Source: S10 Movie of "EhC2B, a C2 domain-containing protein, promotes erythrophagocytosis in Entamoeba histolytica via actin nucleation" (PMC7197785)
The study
The authors examine EhC2B, a C2 domain-containing protein of the parasite Entamoeba histolytica, asking how it binds calcium, lipids and actin and what it does in the amoeba when it takes up red blood cells. Part of the work uses purified proteins to test for effects on actin assembly.

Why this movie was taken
It is one of a set of cell-free reactions filmed the same way with buffer alone, full-length EhC2B, its C2 domain, the tag protein MBP, or mDia1. This one contains mDia1, a formin-family protein included as a control for comparison. There are no cells: 0.1 µM rabbit muscle actin monomer and 0.1 µM mDia1 are mixed with ATP-containing polymerization buffers on a poly-L-lysine-coated glass-bottom dish. Alexa-568 phalloidin (30 nM), which binds actin filaments, gives the signal, shown in grey. Single panel, TIRF microscopy (only fluorescence near the glass), 60X objective with 1.5X zoom, one image per minute, printed clock 0 to 30 minutes. Scale bar 10 µm.

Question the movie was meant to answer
Does actin assemble into filaments in the presence of mDia1, and if so when and how much?

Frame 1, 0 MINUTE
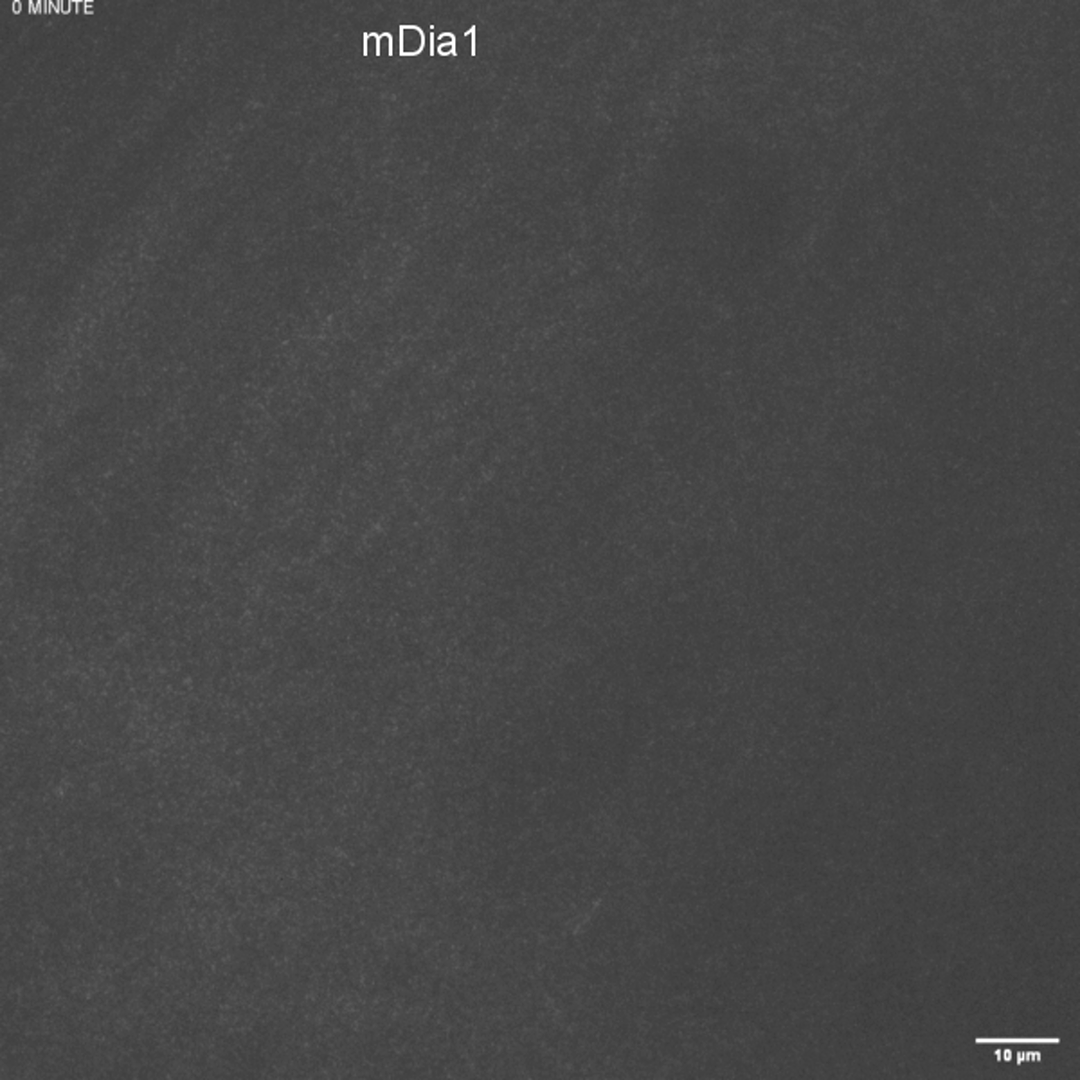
The system is a minimal actin assembly reaction: ATP-loaded muscle actin monomers, the formin mDia1, and phalloidin that lights up only where it has filaments to bind. Actin alone starts filaments slowly, because dimers and trimers fall apart before they can grow. In other work, the paired FH2 domains of mDia1 stabilise these early nuclei, then stay on the fast-growing barbed end as subunits add beneath them. At 0.1 µM, actin sits near the barbed-end critical concentration, so growth should be marginal. Phalloidin probably tips the balance toward polymer by slowing subunit loss, so it is an active ingredient as well as a label. The movie asks whether and when filaments appear with this known nucleator, as a comparison for EhC2B.

At minute 0 the actin is essentially unassembled, or has no polymer long enough to resolve at the glass: phalloidin gives only a grainy haze, whose broad unevenness is probably illumination. The one exception is a faint streak roughly 5 µm long in the lower part of the field. It could be an early filament, formed during mixing or carried over as a seed, but it is barely above background, and one frame cannot show that it is growing or that mDia1 made it.

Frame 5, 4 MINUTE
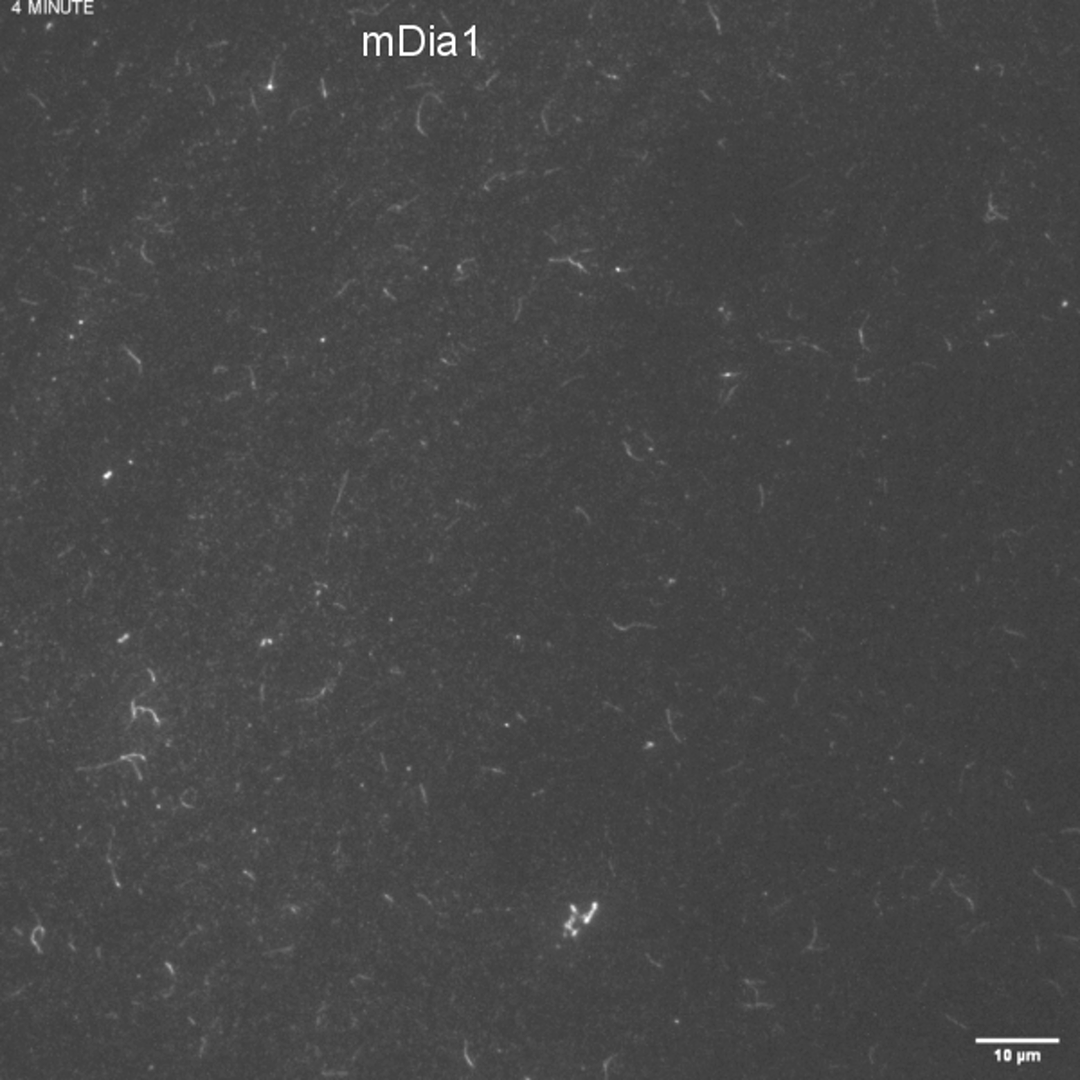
Actin is now present as filaments, so the reaction with mDia1 shows polymer within about a minute. Short, often curved filaments appear by minute 1, and about five times as many distinct ones are detectable by minute 4. Most register as specks or pieces under 2 µm; a visible minority are 2 to 5 µm, and patchy labelling probably breaks up or shortens some of the others. The faint streak at minute 0 was real polymer: it lies where a compact group of filaments is now the brightest structure, perhaps several overlapping or bundled.

Many filaments brighten with little change in contour or position, probably pinned by poly-L-lysine, and their sites already carried a trace of signal at minute 0. That argues for progressive labelling more than elongation. In other work, phalloidin binds slowly, over many minutes at 30 nM, so the signal lags the polymer. Also, 0.1 µM actin should not grow several micrometres in a minute. Some filaments therefore probably formed during mixing, or settled from solution. Many short filaments fit nucleation by mDia1, but only comparison with the buffer reaction can credit the formin.

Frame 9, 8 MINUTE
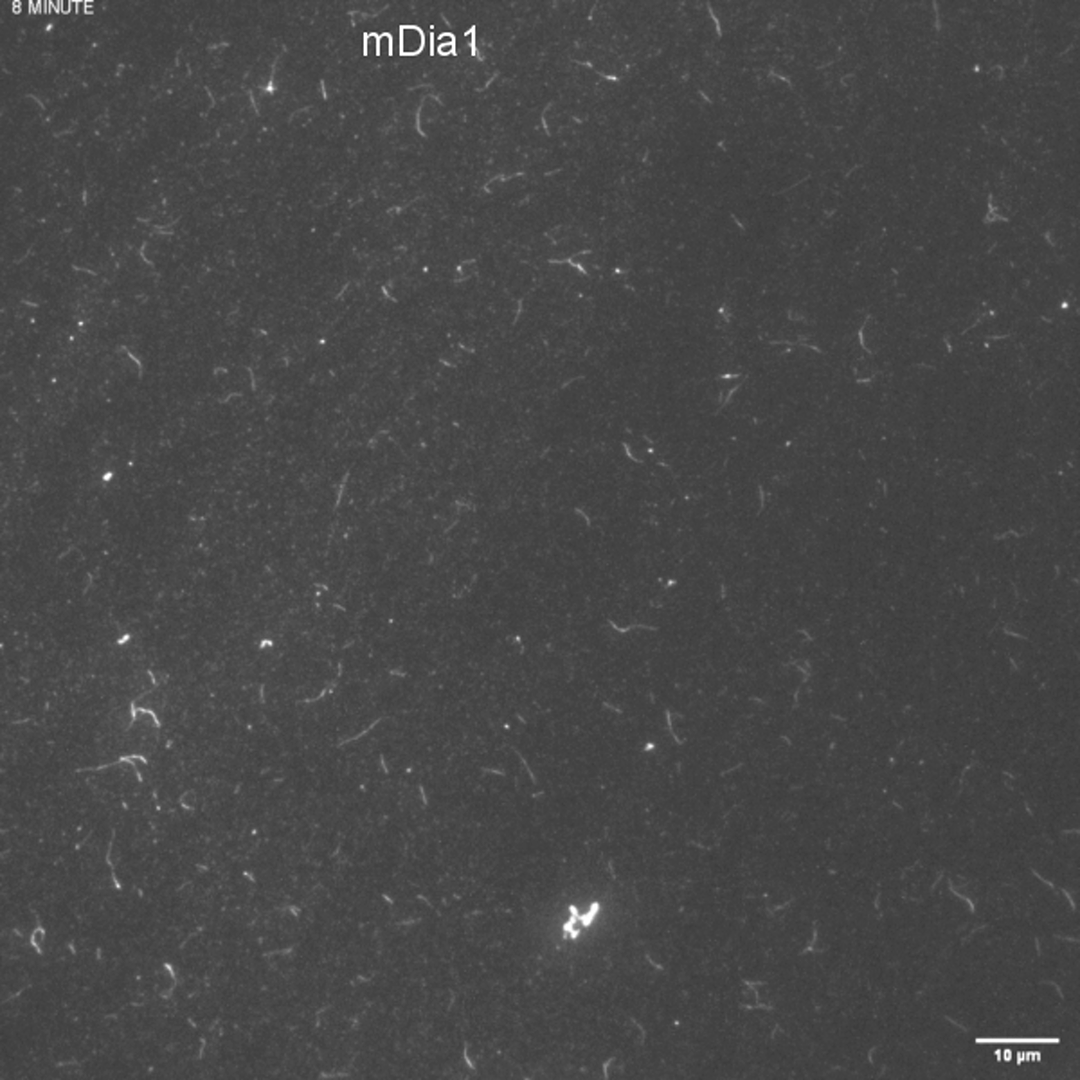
The reaction is still adding labelled polymer at the glass, but mostly not by lengthening the filaments already there. Most filaments keep the same length, curvature and position from minute 4 to 8 and become about half as bright again, as expected if poly-L-lysine pins them, phalloidin is still binding and free actin is near its critical concentration. The number of detectable filaments and specks rises by roughly a third to a half. One filament, about 6 µm long, is faint at minute 5 and at its full length by minute 6, then just brightens. Another, about 3 µm long, appears to the left of the group by minute 7, where there was only background a minute earlier. Both probably landed from solution, since barbed-end growth at this actin concentration would be far slower. A hooked filament, left of the group's upper side, becomes clear by minute 6; it seems to lengthen, but too fast for 0.1 µM actin, and a faint tail already marks its curve, so labelling probably explains most of it.

The compact group brightens more than single filaments but sends out no long ones. Labelling alone should raise both by similar fractions, so it is probably also gaining polymer or capturing filaments; slow phalloidin entry into dense actin is another possibility. Its apparent thickening is partly saturation, and nothing here shows where mDia1 sits.

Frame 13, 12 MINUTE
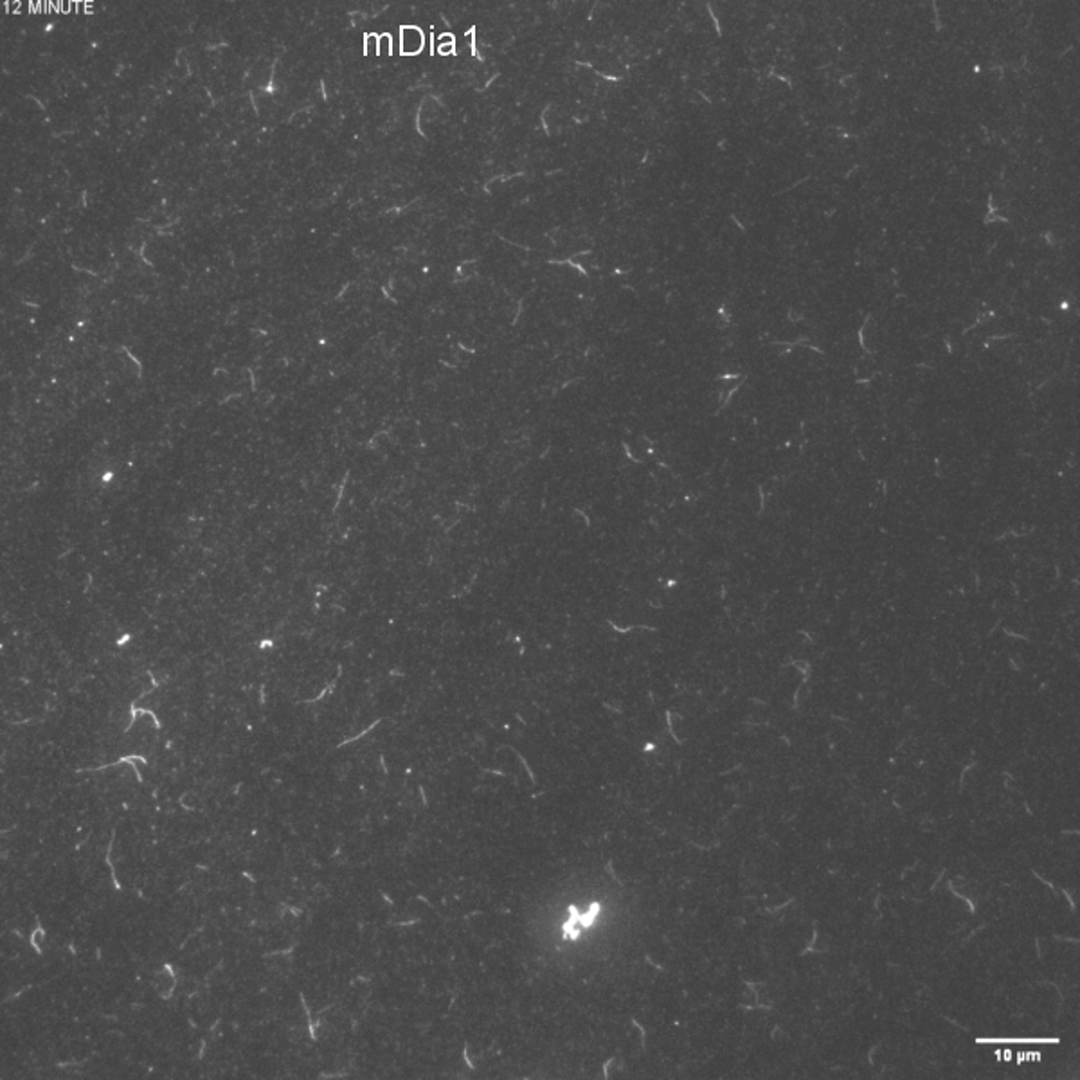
The long-standing single filaments have nearly levelled off, while polymer keeps collecting around them and in the compact group. Most filaments hold the same length and shape from minute 8 to 12 and brighten by only about a tenth, so slow labelling is probably close to its limit and few ends are growing measurably. The faint filament above the group stays about 2.4 µm long, so it shows no extension.

One clear addition is a filament several micrometres long near the lower edge. It appears within a single minute, by minute 9, across a faint filament already there, and its signal keeps rising to minute 12. It probably settled from solution, since 0.1 µM actin can supply only about 0.2 µm of growth per minute.

A second kind of signal is now building: the glass between filaments becomes grainier and its haze climbs across the whole field, while small specks grow in number. Many specks stay in place for minutes, so they are probably short actin filaments too small to resolve, caught on poly-L-lysine, although loose or surface-bound phalloidin could contribute.

The group's core is saturated, but its spreading glow shows that its total signal still rises. It shows no outgrowing filaments, so capture, dense local assembly and delayed labelling all remain possible.

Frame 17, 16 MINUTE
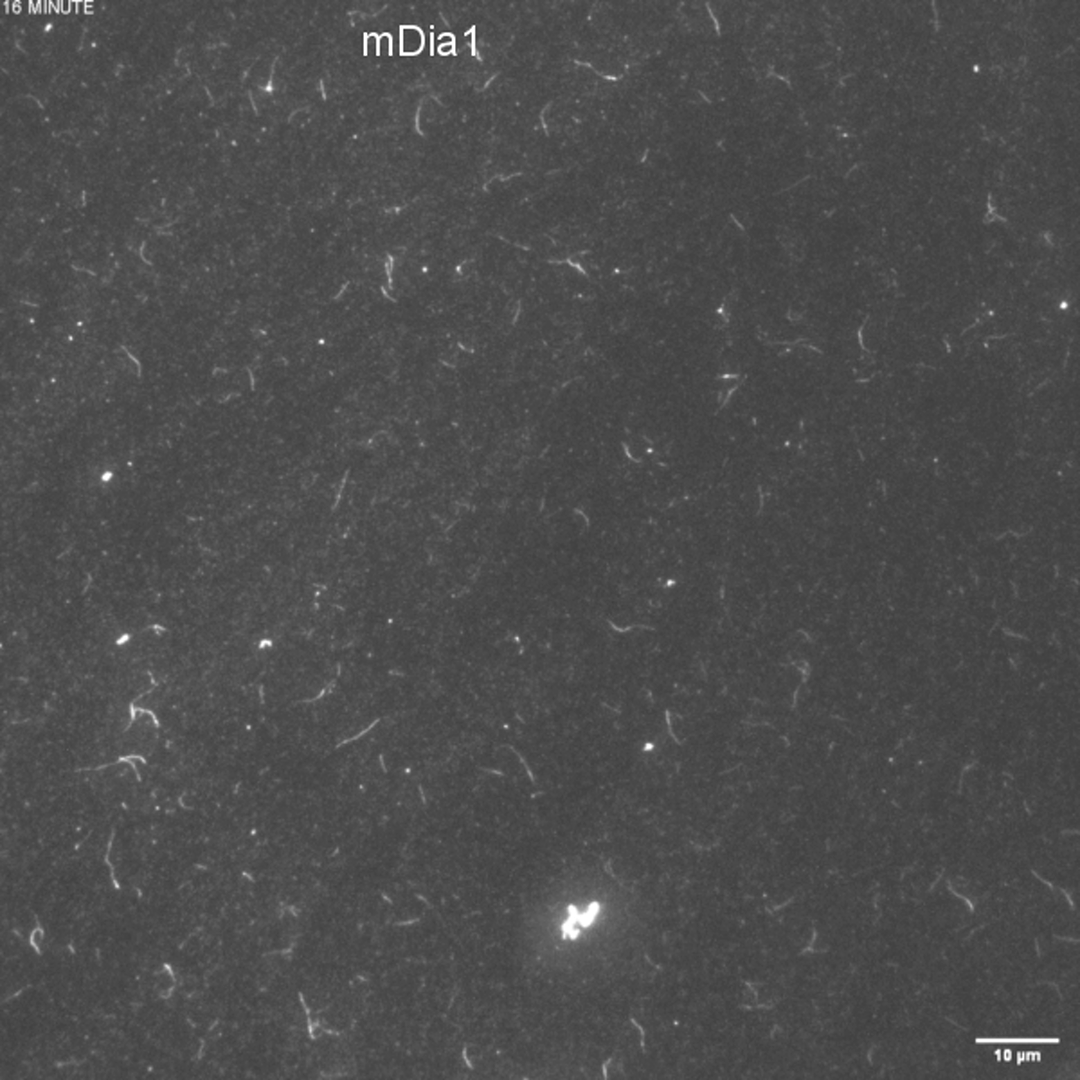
Polymer is still reaching the glass, and the clearest large additions arrive as ready-made structures. By minute 13 a curved filament about 2 µm long appears beside a bright, compact actin body near the left edge. By minute 15 a bent or doubled structure at least 4 µm long appears in the upper left, where there was only background a minute earlier. Both are at least as bright as long-resident filaments when first seen, so they probably assembled and bound phalloidin in solution before poly-L-lysine caught them. The first goes on brightening and may lengthen slightly by minute 16, at a rate 0.1 µM actin could support, although continued labelling or a second overlapping filament would look the same.

The older filaments keep their contours and, on average, almost all their brightness, which argues against depolymerisation. The faint filament above the group keeps its length. Grainy haze between filaments goes on rising slowly, so small polymer is probably still accumulating there.

The group's glow still spreads a little without outgrowing filaments, so its total signal continues to rise. Counts at the glass therefore mix assembly with capture, and neither can be assigned to mDia1 here.

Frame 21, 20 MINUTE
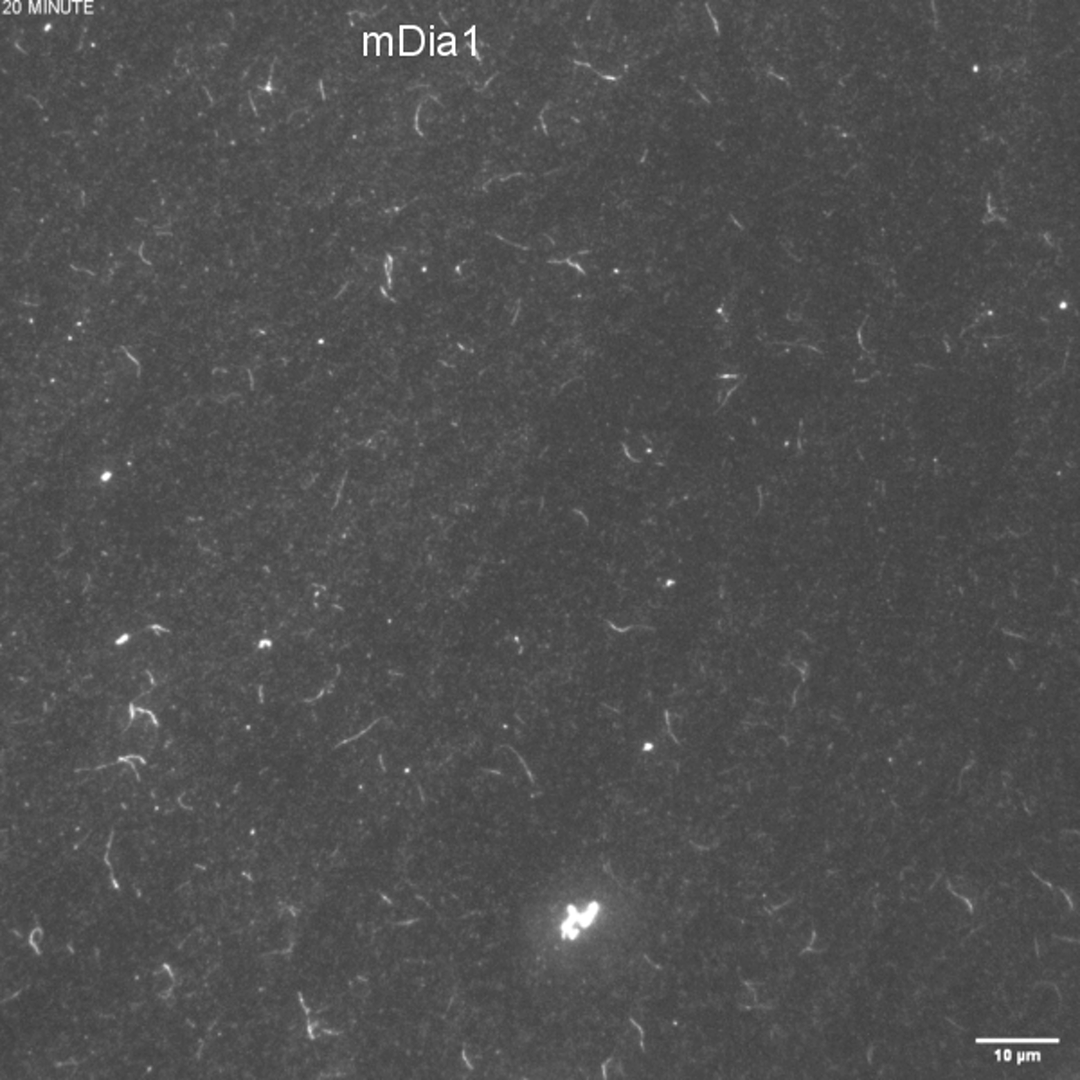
Most resolved filaments are now at or near a plateau, but the surface as a whole is not. Over these four minutes the long-resident filaments keep their ends, curvature and average brightness, and the structure that arrived in the upper left around minute 15 has stayed attached. Two small exceptions stand out. The curved filament that came in around minute 13 extends from about 2.4 to 2.9 µm by minute 18, then stops; that is slow enough for barbed-end growth at 0.1 µM actin, but labelling or a second captured filament could also explain it. A short new filament, about 1 µm long, appears in the upper half of the field around minutes 18 to 19.

Between the filaments, the grainy haze thickens and faint specks keep increasing. Small polymer is probably still settling on the glass, or being labelled there. Ends of long filaments held against poly-L-lysine may be stalled. mDia1 itself is a weaker explanation: in other work its FH2 domains leave the barbed end mostly open to new subunits (PMC6056239). Phalloidin sets a further limit: 30 nM can label at most about a third of 100 nM actin, so late polymer could be under-reported.

The compact group keeps its lobed outline and sends out no filaments; its signal is at most slightly stronger, so its gain has slowed, although saturation hides its core.

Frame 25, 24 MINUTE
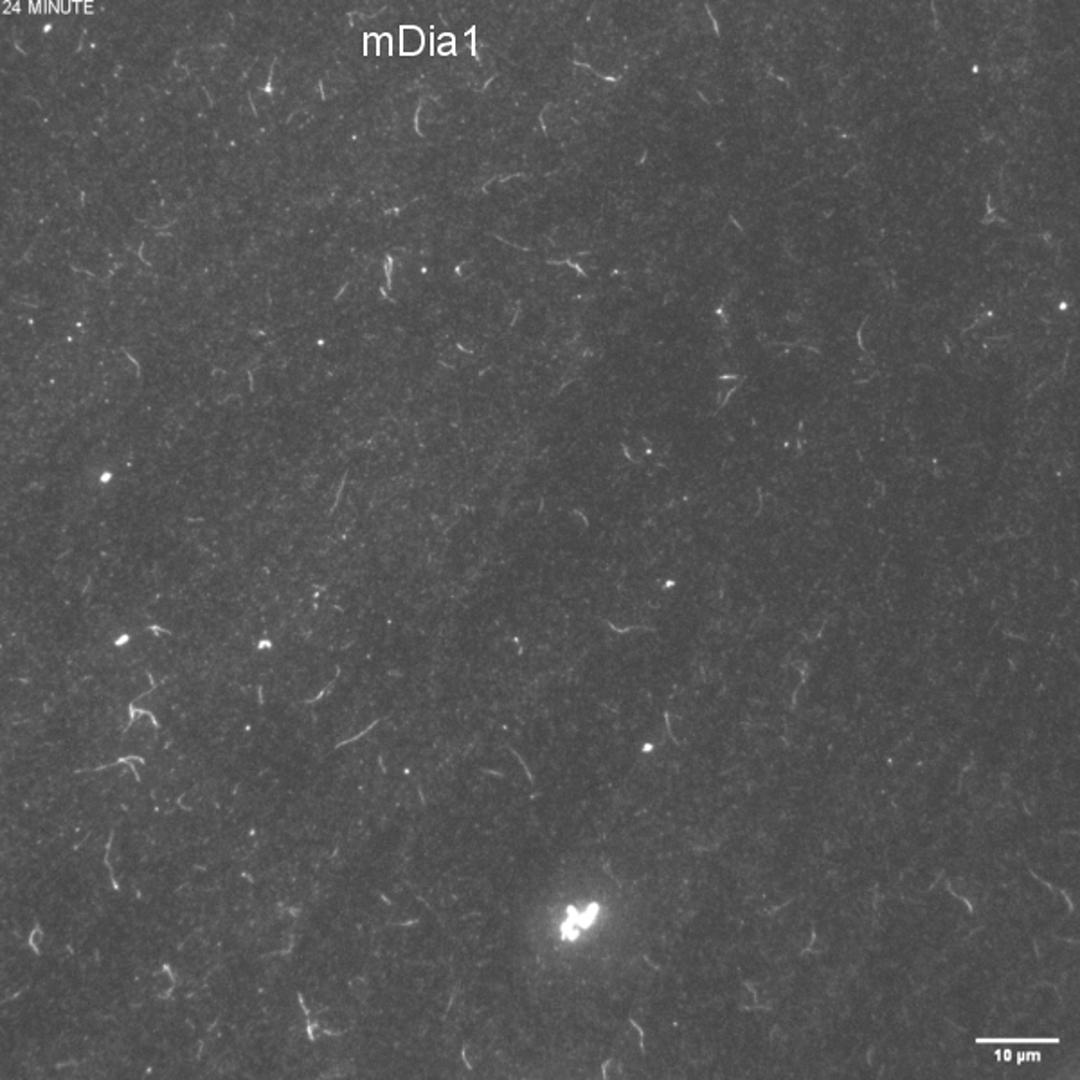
The attached long filaments stay at their plateau, while fine, grainy signal continues to build on the glass between them. Long-resident filaments keep their ends and curvature from minute 20 to 24, and large additions are rare. One probable addition comes at minute 22 on the right side of the field, where a thin filament about 2 to 3 µm long, carrying a bright spot, appears beside a faint curved one. It is there within one minute and then brightens, so it was probably captured rather than grown in place.

Several thin filaments look fainter without shortening. Their average signal drops only by about 6%, and some of the change is loss of contrast against the rising haze; slight bleaching or focus change could supply the rest. The haze gains more in these four minutes than in the four before, while filaments do not brighten with it, so a simple rise in illumination or display gain does not explain it. Short, unresolved actin filaments collecting on poly-L-lysine are the likeliest source, with surface-bound phalloidin as the alternative.

The compact group's signal rises again, by roughly a sixth, and the gap between its lobes narrows. Still no filaments grow out of it, so it gives no sign of mDia1-driven elongation.

